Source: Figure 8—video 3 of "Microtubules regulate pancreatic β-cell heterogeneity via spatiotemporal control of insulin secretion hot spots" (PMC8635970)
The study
The authors attach whole mouse islets to a coating of vascular extracellular matrix, image insulin release from the attached side by TIRF microscopy, and test how removing or stabilising microtubules affects it.

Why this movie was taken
It belongs to a set in which KCl, which depolarises the membrane and forces calcium influx, is applied alone or with glucose. Here two small islets are stimulated with KCl plus glucose (25 mM and 20 mM intended). Left: DMSO (control). Right: nocodazole (Noc), which depolymerises microtubules, given beforehand. The greyscale signal is FluoZin-3, a dye that stays outside cells and fluoresces on binding zinc; zinc is packed with insulin in granules, so one brief flash marks one release event. Dye and stimulus were added together. Each slice is a five-frame projection covering 500 ms; the printed clock runs from 00:00 to 02:29 (min:s) after stimulation. Scale bar 10 µm. Cell borders are not marked.

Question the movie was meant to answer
When, where and how often do release flashes occur in each islet under combined KCl and glucose, with and without microtubules?

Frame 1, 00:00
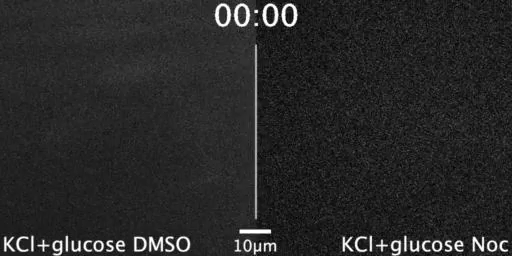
Beta cells make up most of a mouse islet, and each holds thousands of granules packed with zinc and insulin. Normally, glucose metabolism raises ATP, which closes K-ATP channels, depolarises the membrane and opens voltage-gated calcium channels; calcium then drives SNARE-mediated fusion of docked, primed granules. High KCl bypasses the metabolic step by depolarising the cells directly, while glucose adds metabolic signals that amplify secretion. When a granule fuses, its zinc meets FluoZin-3 outside the cell and should light a brief spot, here only where the islet faces the vascular matrix, the surface that stands in for its capillary contact.

Work in beta cells suggests that microtubules both supply granules and pull them away from the membrane, so they could promote or restrain release. The nocodazole islet tests this: with calcium entry forced, does losing microtubules change how many granules fuse, when, and in which places?

At 00:00 neither islet shows a distinct release flash, and the close-up of the nocodazole islet contains only noise. Stimulus and dye have probably only just reached the attached cells. The control's smoother, slightly higher haze could reflect dye background or display scaling, so it is not evidence of secretion.

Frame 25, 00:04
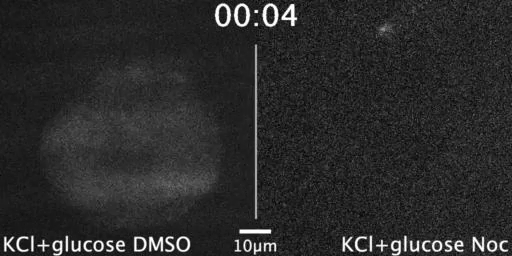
The nocodazole islet has begun discrete granule release: one compact flash appears at 00:02, disappears, and a second appears about 10 µm away at 00:04. The separate positions suggest two fusion events, in one cell or in neighbours, since a beta cell is roughly that wide. Forced calcium entry can therefore trigger fusion after nocodazole, probably of granules already docked and primed; events this early need not involve new transport along microtubules.

In the control, FluoZin-3 signal instead outlines the attached islet from its edge, then spreads over the darker centre within about 4 seconds. This inward filling probably reflects dye entering the narrow space between cells and matrix and meeting zinc there. Zinc from secretion, including release outside the TIRF layer, could add to the glow, so it cannot be counted as fusion. One faint, blurred spot near the islet edge at 00:03, gone by 00:04, is a possible control release event. So few events cannot establish a difference in rate.

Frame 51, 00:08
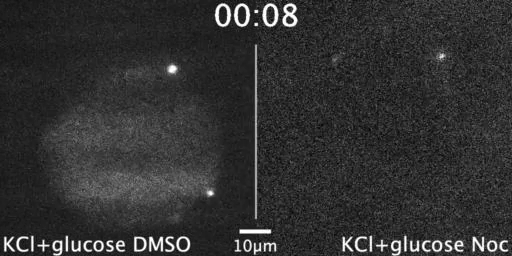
Both islets now release granules repeatedly, partly by returning to places already used. In the control, flashes at 00:05, 00:07 and 00:08 fall within 2 µm of one place at the islet edge, with dark moments between them. Near the opposite margin another site lights at 00:06, brightens at 00:07 and then fades, and a new edge flash appears at 00:08, while weaker spots appear elsewhere. Returning flashes suggest a release hot spot where several primed granules share fusion machinery and calcium channels, although one granule reopening its pore is possible. The brightest flashes, at 00:08, could be larger zinc loads or several fusions within one 500 ms slice.

The nocodazole islet fires at three places in a slice at 00:05 and 00:06. Five of its flashes between 00:05 and 00:08 nevertheless fall within about 8 µm of each other, probably in one cell, so release clusters here too. In other work, losing microtubules adds hot spots per cell and events per hot spot (PMC10250740). The control's haze rises further and more slowly, so its sharp flashes report secretion better.

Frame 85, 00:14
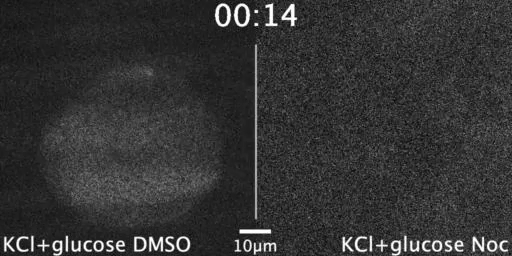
Release continues in both islets but thins out. The control's two edge sites from 00:08 go dark, yet a granule fuses at another part of the edge at 00:09, one near the rim at 00:11, and two in the interior at 00:12, about 12 µm apart. One of the interior flashes is broad and diffuse, perhaps zinc spreading in the cleft beneath the cells; the other is small and compact. Both are gone by 00:13, and a faint edge spot at 00:14 is only a possible event. Thinning could mean the cells have spent some of their most readily released granules, or that calcium channels are inactivating, but a lull of seconds may be chance.

The nocodazole islet fires at one margin at 00:09, then about 44 µm away at 00:10, so in a different cell. That second site goes dark for one slice and fires again within 1 µm at 00:11, with a trace left at 00:13. Granules can therefore return to one release site within a second after nocodazole, and control release is not confined to the edge.

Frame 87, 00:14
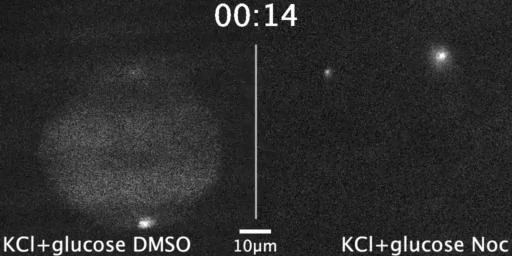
The short lull ends in both islets within about half a second, as new granules fuse at sites used before. In the nocodazole islet, two sites dark in the previous slice flash together about 37 µm apart, several beta-cell widths, so at least two cells are probably releasing independently. Both lie within 1 µm of earlier flashes, at 00:08 and 00:06, which fits persistent hot spots without microtubules. The larger flash has a compact, slightly lobed core and a halo about 6 µm across, as expected if zinc spreads from the opening pore during the 500 ms projection; the lobes could also be two neighbouring granules fusing. The small flash may be a lighter zinc load or a partly open pore.

The control fires strongly at its edge, within 1 µm of its 00:09 flash and across the islet from the faint 00:14 spot. This flash is elongated, perhaps from closely spaced fusions or zinc spreading along a narrow cleft.

Releasable granules therefore remain in both islets, which weakens depletion as the reason for the earlier thinning. The nocodazole display is rescaled at this slice, so its flashes and background are not comparable with earlier ones.

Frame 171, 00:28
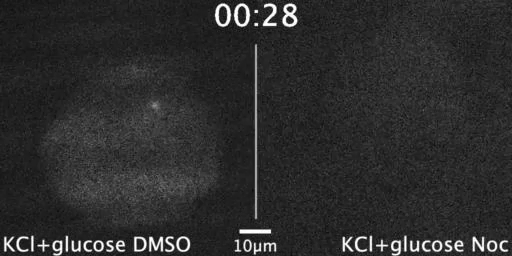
Both islets keep releasing granules at similar rates, and both return to sites already used. In nocodazole, flashes at 00:15, 00:18, 00:19 and 00:20 lie within about 4 µm of the larger 00:14 flash, so one cell probably fires again and again there. Granules also fuse elsewhere across the islet at 00:16, 00:17, 00:22, 00:24 and 00:25, and a flash at 00:21 is diffuse, as if its zinc is already dispersing. No distinct flash follows from 00:26 to 00:28; calcium entry or primed granules may be waning, or the gap may be chance.

The control fires strongly at three separate edge sites at 00:19, 00:20 and 00:21, the first about 2 µm from its 00:14 flash. After about two quiet seconds it releases near the rim at 00:24, in the interior at 00:25 within 1 µm of a 00:12 site, and at two interior sites about 9 µm apart at 00:26. Its first hot spot, used at 00:05 to 00:08, fires again at 00:26, and the 00:28 flash lies within 1 µm of a faint 00:19 spot. Reuse after 10 to 20 seconds suggests lasting release sites where waiting or newly arrived granules fuse, in cells with and without microtubules.

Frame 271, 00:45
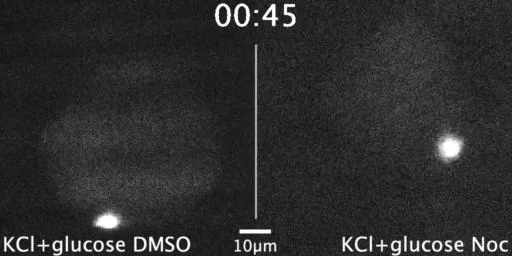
The nocodazole islet still holds granules it can release, and after its quiet spell it fires in a burst. A granule fuses brightly in the interior at 00:31; between 00:35 and 00:37 several more release within about 5 µm of it, one spreading zinc about 12 µm wide at 00:36. So much release from a beta-cell-sized area suggests one very active cell, perhaps with several granules fusing close together. Other sites fire near the margin at 00:35, 00:41 and 00:43, and a large, round flash follows at 00:45 about 30 µm from the 00:31 site, so other cells also respond. This weakens my suggestion that primed granules were waning. Later fusions could draw on remaining docked granules or on others reaching the membrane by diffusion or along actin; the movie cannot tell these apart.

In the control, granules fuse near the margin at 00:34 and 00:35 and at a previously used interior site at 00:36. It then shows no clear flash for about 8 seconds, until an edge site that glowed faintly at 00:34 fires strongly at 00:45, about 2 µm away.

The control's haze dims while haze emerges beneath the nocodazole islet. The background outside that islet stays steady, so display scaling does not explain the rise; zinc or dye is probably gathering under the cells.

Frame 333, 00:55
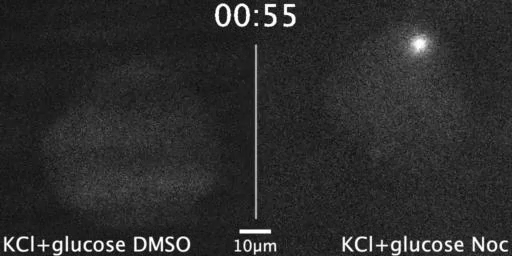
Both islets go on releasing granules almost a minute into stimulation, the nocodazole islet more often. There, a flash at 00:47 lies about 2 µm from the 00:45 site and another at 00:48 about 5 µm from it, while bright flashes at 00:50 and 00:55 appear near the opposite margin, about 4 µm apart. Weaker flashes at 00:50 and 00:51 lie in the interior where the 00:35 burst occurred. Release therefore moves among at least two or three cells and returns close to recent sites, much as in the control, so I see no loss of local confinement without microtubules.

The control is quiet for about 9 seconds after 00:45, then three granules fuse between 00:54 and 00:55 at widely separated places, the last in a saturated flash at the edge. Its cells therefore kept primed granules and enough calcium through the pause. Fusion this late still needs both; losing microtubules may leave more granules near the membrane by ending their withdrawal, which would fit the shorter pauses after nocodazole. The control's haze persists while no granules fuse, so haze does not measure ongoing fusion.

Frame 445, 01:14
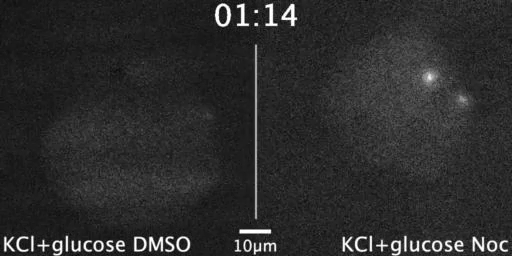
The nocodazole islet becomes very active, with about 20 distinct flashes in this interval against about five in the control, so its cells still have primed granules and enough calcium more than a minute into stimulation. Its pauses are short: granules fuse at 00:56, 00:59, 01:02 and 01:03, and from 01:05 release follows about every second from margins and interior. The 00:59 flash reuses the 00:41 margin site. A granule fuses near one margin at 01:08, with a faint spot about 20 µm away; a bright flash at 01:10 repeats a 01:06 site within 1 µm, and a 01:14 flash lies within about 3 µm of it while another fires 13 µm away, probably from a different cell. Such repetition shows that hot spots can work without microtubules, perhaps held by scaffold proteins at the matrix contact.

The control also continues. Granules fuse at 00:56 and 00:57, at the edge at 01:04, and at 01:08; a saturated flash at 01:13 then returns to the 01:08 site within 1 µm, one of the brightest control events so far. The brief mottling across the control at 01:01 is probably optical, not release. Nocodazole's haze strengthens over a steady background, as if zinc is gathering beneath the cells.

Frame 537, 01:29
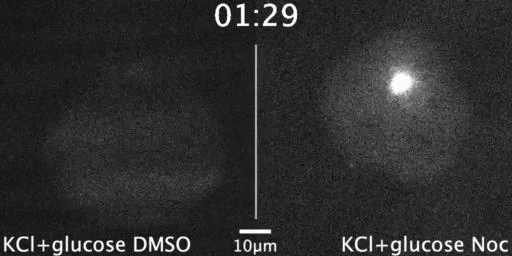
The nocodazole islet keeps releasing strongly, so almost 90 seconds into stimulation its cells still hold granules that calcium can fuse. Apart from a quiet spell of about three to four seconds before 01:20, flashes follow every second or two. Two margin sites fire at 01:20, another nearby at 01:21, two sites together at 01:22, and a broad interior release follows at 01:24. Five or more separate sites then light between 01:26 and 01:28, too far apart to be one cell. At 01:29 an intense flash appears about 1 µm from a 01:22 site and 7 µm from the 01:24 site. Its core, about 8 µm across, and wide halo suggest much zinc leaving at once, perhaps from several granules fusing within the slice or to one another before opening, but saturation hides any separate events.

The control releases much less but is not silent: one granule fuses near its rim at 01:17, a smaller flash follows at 01:21, and two weak edge spots at 01:27. Calcium entry and some primed granules therefore persist there too. About four control flashes against roughly 17 after nocodazole fits microtubules limiting how many granules stay available, although one islet per condition limits the comparison.

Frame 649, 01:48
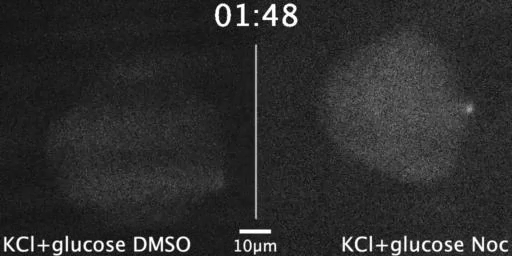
Granules fuse at sites all around the rim of the nocodazole islet, so many of its cells probably still have calcium entry and primed granules. After the intense 01:29 release ends, a margin site used at 01:20 fires again at 01:30 within about 1 µm. Granules fuse near another margin at 01:32 and 01:34, and a bright flash follows at 01:35 about 44 µm away on the opposite margin, almost certainly from a different cell. Later releases come at 01:40, 01:42, 01:43, 01:45, 01:47 and 01:48; the diffuse ones are probably zinc already dispersing. The 01:48 flash lies about 2 µm from a very faint 01:38 spot, possibly a reused site.

The control also releases at several places, mostly on its rim: at 01:30, 01:34, 01:38 and 01:39, then weakly at 01:40 and in the interior at 01:43. The 01:34 and 01:38 flashes fall within about 1 µm of sites used at 01:04 and 00:19, so some release sites stay usable for over a minute. About six control flashes against about 13 after nocodazole shows a difference in rate here, not silence in one islet.

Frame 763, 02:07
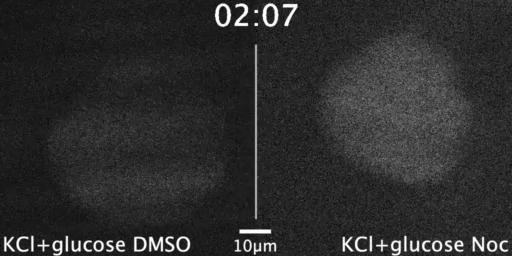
Cells of the nocodazole islet keep releasing granules past two minutes, then pause. Four flashes at 01:51, 01:52, 01:58 and 02:02 fall within about 5 µm of each other on one margin, the last three within 2 µm, so this rim site is probably a hot spot in one cell. The 01:51 flash is about 46 µm from the 01:48 site, so it comes from a different cell. A saturated release at 01:54 lights another margin; the broad glow left half a second later is probably its zinc spreading beneath the cells, and the dark hole inside it matches the flash just before, as if the display subtracts the previous slice. The persistence of bright flashes may therefore be underestimated. The same region releases again at 02:00, about 2 µm away. Flashes at 01:59 and 02:01 add further sites, and no distinct flash follows from 02:05 to 02:07.

The quiet could mean waning calcium entry or fewer primed granules, but earlier pauses of similar length ended in renewed release. The control shows one clear rim flash at 01:52 and then none, its longest silence so far, against about 20 flashes after nocodazole. Nocodazole's haze persists without flashes, so it does not report current fusion.

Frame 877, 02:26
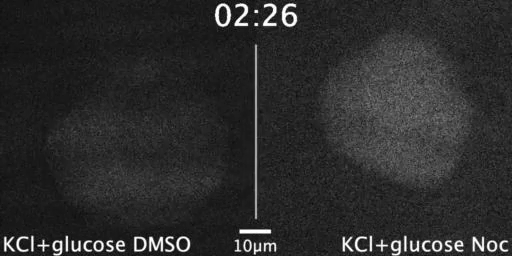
The control cells break a silence of about 18 seconds, which shows that they kept releasable granules and enough calcium to fuse them beyond two minutes. A weak, diffuse release appears at 02:10. A much larger one follows at 02:19 about 15 µm away, probably from a different cell, and a second bright flash at 02:21 lies about 7 µm from that, perhaps in the same cell. The broad, irregular glow at 02:19, about 8 µm across with a wider halo, suggests several granules fusing close together or zinc spreading in the cleft beneath the cells. Control release therefore becomes rare but can still be large.

The nocodazole islet ends its pause at 02:10 and then fires vigorously. Saturated or bright flashes appear at several well-separated sites at 02:13, 02:14, 02:15, 02:16 and 02:18, with at least three lit in one slice at 02:15, so different cells respond close together in time. The sharp 02:16 flash reuses the 01:35 margin site within 1 µm, 40 seconds later. After weak spots at 02:19 and 02:21 its release thins, and neither islet shows a clear flash at 02:26; earlier pauses ended in renewed release, so this need not mark the end of secretion.

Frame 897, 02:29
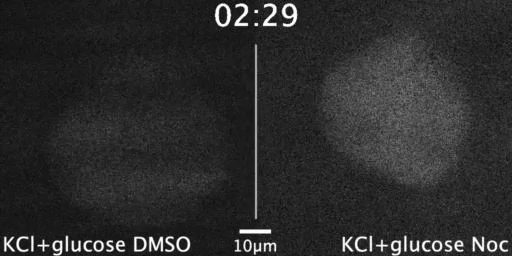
Cells of the nocodazole islet still release strongly at the end of the movie: within the same second as the quiet 02:26 slice, zinc escapes at the islet margin in a saturated flash about 9 by 6 µm, gone by 02:27. It lies within 1 µm of the 02:18 flash, so this rim site has been reused. Its size fits several granules fusing close together, or one large zinc load spreading at the islet rim. A faint, diffuse patch near the opposite margin at 02:28, about 44 µm away and gone by 02:29, may be zinc dispersing from a different cell. Calcium entry and primed granules therefore persist for almost two and a half minutes without microtubules.

The control shows no distinct flash here. Over the whole movie the two islets give similar numbers of flashes before 00:45, roughly 37 and 39, but afterwards the control gives about 23, few of them after 01:45, while the nocodazole islet gives about 89. Both keep returning to used sites. That fits microtubules restraining release, probably by withdrawing granules from the membrane, but one islet per condition cannot establish it.

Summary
Calcium entering depolarised beta cells drives insulin granules to fuse, and their zinc lights FluoZin-3 outside the cell. High KCl forces that depolarisation and glucose should amplify release. Neither islet shows a flash at 00:00, but nocodazole-treated cells release by 00:02, and control cells clearly by 00:05. Early release probably draws on docked, primed granules, so it need not require microtubule transport.

Both islets then fire at similar rates for about 45 seconds. After that the control slows, with flashes still at 00:54-00:57, 01:04, 01:13, 01:17 and 01:30-01:43, then only a few, including a large release at 02:19 and another at 02:21. Nocodazole-treated cells keep firing to the end between pauses of a few seconds, from sites too far apart to be one cell. Haze beneath the control islet dims while haze beneath the nocodazole islet grows; it persists without flashes, as at 02:29, so it does not report current fusion.

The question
Every slice can be read, so the movie answers when, roughly where and how often for this pair. Distinct flashes number about 60 in the control and about 130 after nocodazole, although the control's attached area is larger (roughly 2,500 against 1,700 µm²). Before 00:45 the totals are about 37 and 39; afterwards, about 23 and 89. Control flashes fall from about 15-18 per 15 seconds to 3-6 after 00:30 and 1-2 after 01:45, except for 2 in the last 15 seconds, while nocodazole stays at 9-18. Exact counts depend on the detection threshold, close fusions merge, and weak nocodazole flashes may be missed before its display is rescaled at 00:14. Both islets use rim and interior sites and return to them.

More sustained release without microtubules fits their restraining secretion, probably by withdrawing granules (PMC9305484), but one islet per condition without marked cell borders cannot establish this. In the companion pair of large islets nocodazole also gives more flashes (roughly 175 against 105), mainly early, and both islets slow with time. In the KCl-only pair it does not (about 45 against 65). The excess may therefore need glucose, though single pairs could differ by chance.

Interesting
Release sites are reused in both islets. About half of control flashes and 60% of nocodazole flashes have another flash within 1.6 µm at some time, more than expected if flashes were placed at random at the same distances from the rim (about 19% and 31%). Hot spots therefore do not need intact microtubules; other work finds more hot spots and more events per hot spot without them (PMC10250740), and scaffolds such as liprin-α1 localise fusion (PMC12393827). Fairly sure of reuse, unsure of the anchor; mapping flashes against labelled ELKS or liprin would test it.

Some nocodazole flashes are very large (00:36, 01:29, 02:26), as are the control's at 01:13 and 02:19. Several granules may fuse together or to one another, but saturation and zinc spreading could mimic this. Low confidence; faster, unsaturated imaging with a granule-membrane pHluorin would separate events.

Haze fills beneath the control over about 10 seconds and then fades, but emerges beneath the nocodazole islet only from about 00:20-00:25 and climbs to a plateau near 02:00, over a steady background. Zinc may accumulate in the cleft as release continues, or nocodazole or poorer dye access may alter the cleft. Moderately sure of the rise, unsure of the cause; a zinc-insensitive extracellular dye would distinguish access from zinc.

